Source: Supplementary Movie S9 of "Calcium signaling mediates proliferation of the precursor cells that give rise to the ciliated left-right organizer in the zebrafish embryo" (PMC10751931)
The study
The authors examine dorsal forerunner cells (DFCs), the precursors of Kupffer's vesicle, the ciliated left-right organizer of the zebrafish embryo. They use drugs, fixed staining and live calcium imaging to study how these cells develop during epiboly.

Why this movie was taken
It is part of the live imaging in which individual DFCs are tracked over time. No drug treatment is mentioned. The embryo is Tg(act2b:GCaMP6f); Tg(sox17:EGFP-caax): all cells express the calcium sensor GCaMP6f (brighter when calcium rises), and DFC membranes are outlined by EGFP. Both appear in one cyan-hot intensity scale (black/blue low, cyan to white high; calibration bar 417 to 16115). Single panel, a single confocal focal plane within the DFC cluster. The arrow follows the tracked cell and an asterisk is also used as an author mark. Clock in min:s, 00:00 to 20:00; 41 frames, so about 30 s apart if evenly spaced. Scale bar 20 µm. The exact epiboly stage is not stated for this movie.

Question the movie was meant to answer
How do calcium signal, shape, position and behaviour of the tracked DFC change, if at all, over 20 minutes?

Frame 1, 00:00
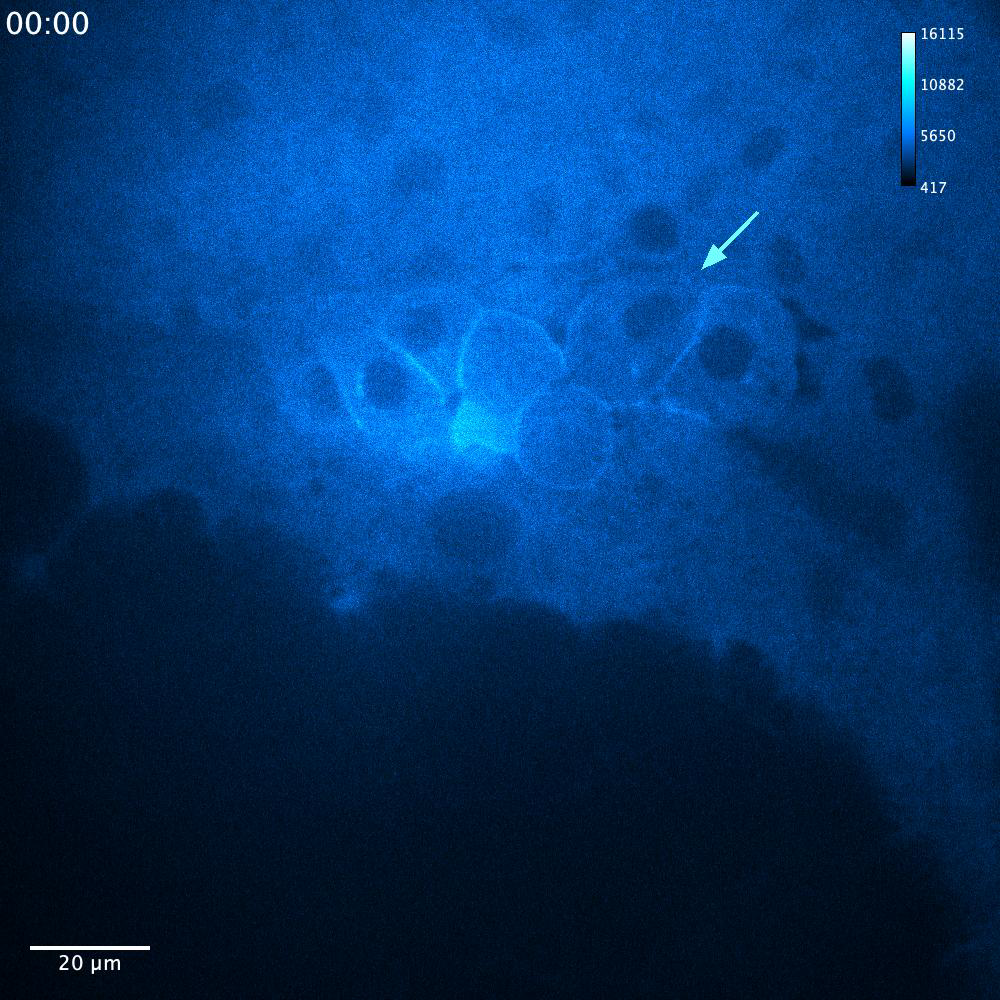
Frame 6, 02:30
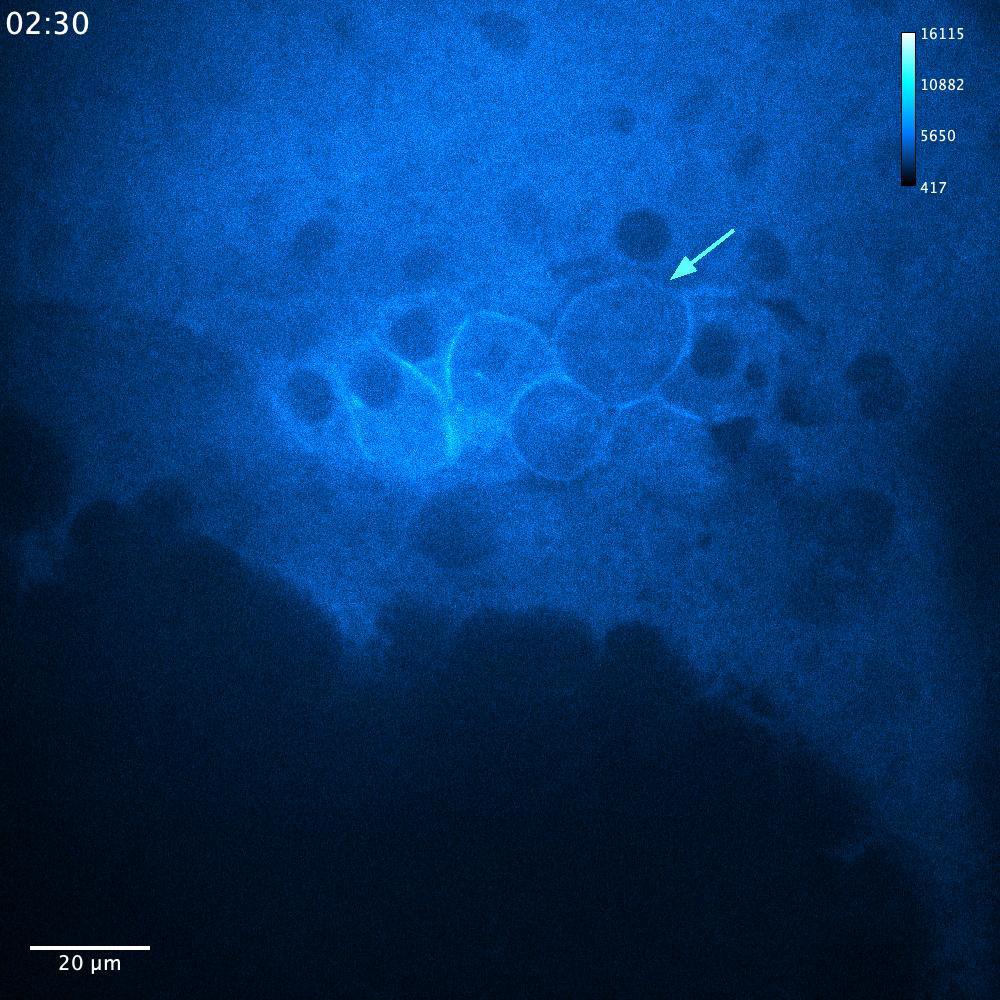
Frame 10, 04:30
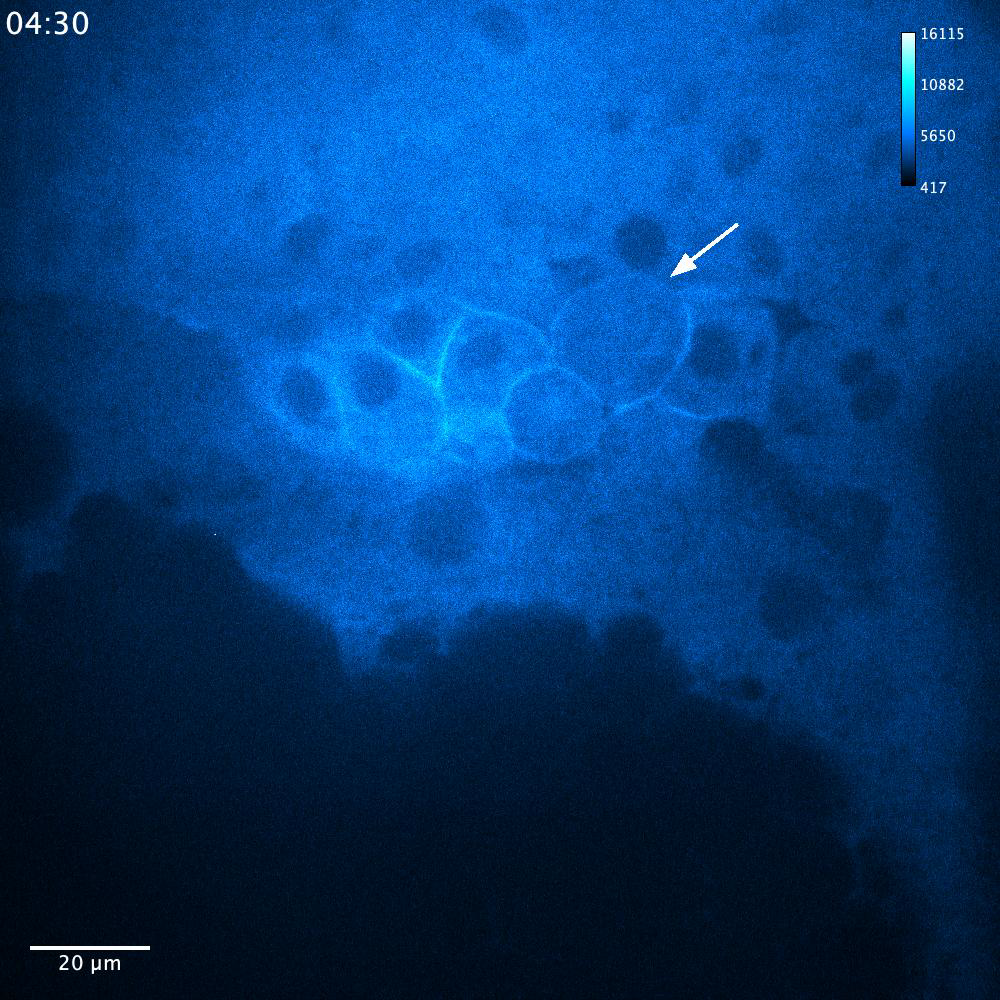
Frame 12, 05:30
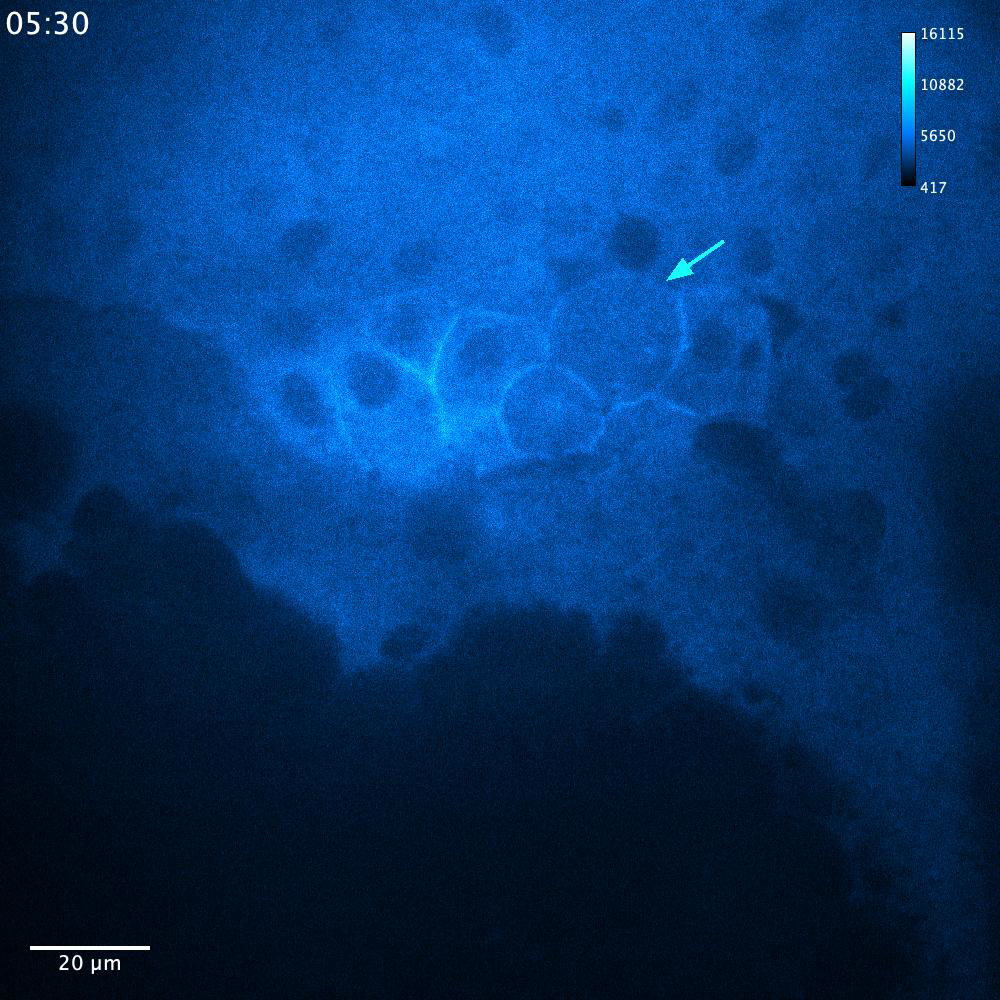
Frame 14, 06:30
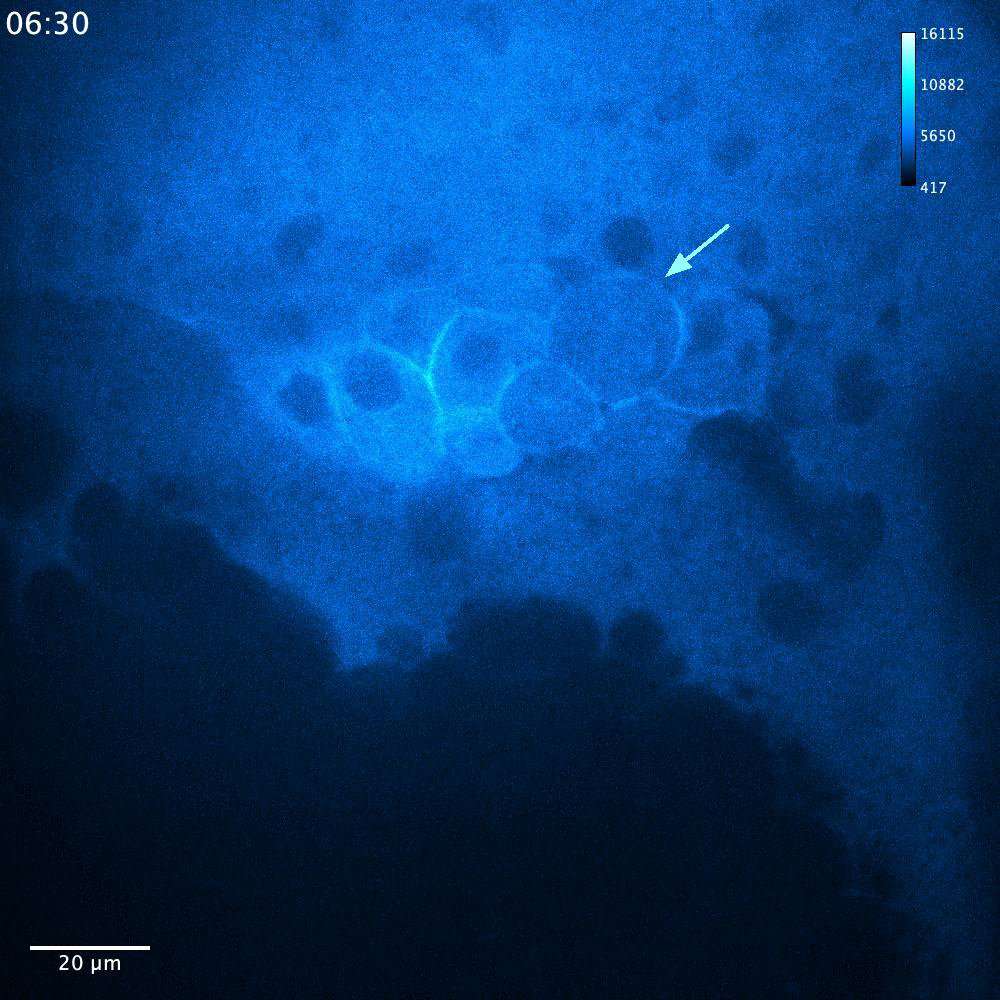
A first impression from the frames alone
One DFC pulses calcium repeatedly and alone, then stops. Seen: the cell is bright at 00:00, 05:00 and 08:30. The two complete pulses last a minute or less, stop at the cell border, and are not followed by flashes in touching DFCs. No pulse is seen from 09:00 to 20:00, and the cell does not divide in view. Inference: it may be in a distinct signalling state. It is squeezed between cells that are rounded and lack nuclear shadows, so stretch-activated entry driven by rounding neighbours is one idea; spontaneous store release is another. The lack of spread argues against strong calcium coupling at that moment, although DFCs are generally considered to be gap-junction coupled.

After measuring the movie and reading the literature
Pulsing cell is the authors' own Movie S8 cell
The small cell that flashes with calcium three times here is very probably a slice through the cell the authors already marked as flashing three times in their companion movie, which appears to be the same embryo filmed at the same moments at another depth.

Dorsal forerunner cells (DFCs) build the zebrafish left-right organizer and show brief calcium flashes during epiboly. The first reader saw one small, squeezed DFC in Movie S9 flash three times, alone, then go quiet, and suggested an unusual state or stretch by rounding neighbours.

One test could not be run: no planes between S8 and S9 are published, so the identity argued below is inferred.

The flashes are real. In one cell, 3 of 41 frames (1, 11, 18) stand out, by 21-27% over background, at all 9 ROI positions tried. 'Alone' needs narrowing: at frame 18 the left neighbour also rises 7.6%, which may be out-of-focus light.

The cell is very probably not new. In Movie S8 the authors arrow one DFC and asterisk its fluxes at frames 1, 11 and 18, matching 3 of 3. The movies appear to be one recording at two depths: background fluctuations correlate at 0.94 unshifted and at most 0.44 over 40 shifts, and a second flashing spot matches at 4 of 4 S9 frames. The S9 flash lies 92%, 94% and 66% inside the S8 flash. The 66% and an inconclusive drift comparison count against; two stacked cells flashing together remain possible. In S8 the cell is larger, with a nucleus, which removes the main motive for the squeezing idea.

Sampling limits the rest. The paper measured fluxes of 5-17 s, mean 11.7 s, in 13 cells; frames here are 30 s apart. No later pulse appears in 23 frames of either movie, but three random events would all fall in the first 18 frames with p=0.077, or 0.17 if filming began on a flash. A stop is not established. Nor can lack of spread be judged: Movie S4 shows adjacent cells bright together, and the paper maps clusters of fluxing neighbours.

The paper says some DFCs flux several times, citing S8, and that 10 tracked cells with cytoplasmic flux did not change grossly. Fig. 7D shows the bright wedge, unmarked. Fluxes were absent in 0 of 6 thapsigargin and 0 of 6 CPA embryos, that is none of 12 fluxed, so SERCA-dependent signalling is the default; the trigger in this cell is untested.

Verdict: true observation in one cell, unsupported interpretation, already in the source paper. The useful addition is that S8 and S9 should not be counted as independent embryos. Fast full-volume imaging would be needed to ask whether DFCs pulse in bouts.

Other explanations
1. Stretch-activated entry because the cell is squeezed by rounding neighbours: about 2% as cause. For: it touches rounded cells in the S9 plane. Against: in S8 the cell is larger, nucleated and not visibly squeezed; rounded neighbours persist through silent stretches. Contact area and pressure were not measured; no channel block exists.
2. Distinct signalling state ending about 09:00: about 5%. For: 3 pulses then 0 of 23 frames. Against: p=0.077-0.17 with about 39% capture; n=1 cell.
3. Release from intracellular stores: consistent with the paper, where 0 of 6 thapsigargin and 0 of 6 CPA embryos showed fluxes while 11 of 12 DMSO embryos showed cytoplasmic fluxes; compatible with the best explanation. Not tested in this cell.
4. Two coupled cells stacked in z flashing together: about 5%. For: no intermediate planes; 66% overlap at frame 18. Against: 92% and 94% overlap at frames 1 and 11 and one cell is simpler.
5. Artefact (flicker, focus, cell moving through plane): under 2%. Against: survives background normalisation at 9 of 9 ROI positions and is present in two planes.
6. Weak coupling: cannot be tested at 30 s. The left ROI rises 7.6% at frame 18, S4 frame 13 shows adjacent cells bright together, and the paper reports clusters of 2-6 fluxing neighbours.

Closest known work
PMC10751931 (source; opened) is the nearest and only paper opened. Same: cell type, reporter and, by the measurements here, the same three events. Left as new: only the practical point that S8 and S9 appear to be two planes of one recording. Chen et al. 2017 (GCaMP6s fluxes in EVL cells and DFCs) and Schneider et al. 2008 (fluxes in the DFC region at 60-70% epiboly) are known here only as the source describes them; not found in six searches, not opened. PMC13206805 (repetitive Ca2+ transients in zebrafish wound macrophages; opening seen in a check, not opened): another cell type and context.

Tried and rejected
Drift correlation between S8 and S9 as a test of one recording: inconclusive. First phase-correlation script failed. First overlap estimate (96%, 72%, 76%) used a cropped search window and is replaced by 92%, 94%, 66%. The flash detector on maximum projections responds to motion and arrows, so its counts are not used as rates. Frame 31 as a fourth pulse: rejected as whole-field. Decline in flash height is not interpreted, as each flash is sampled at unknown phase. Zero noise values for S8 in a check come from a masking slip and are ignored.

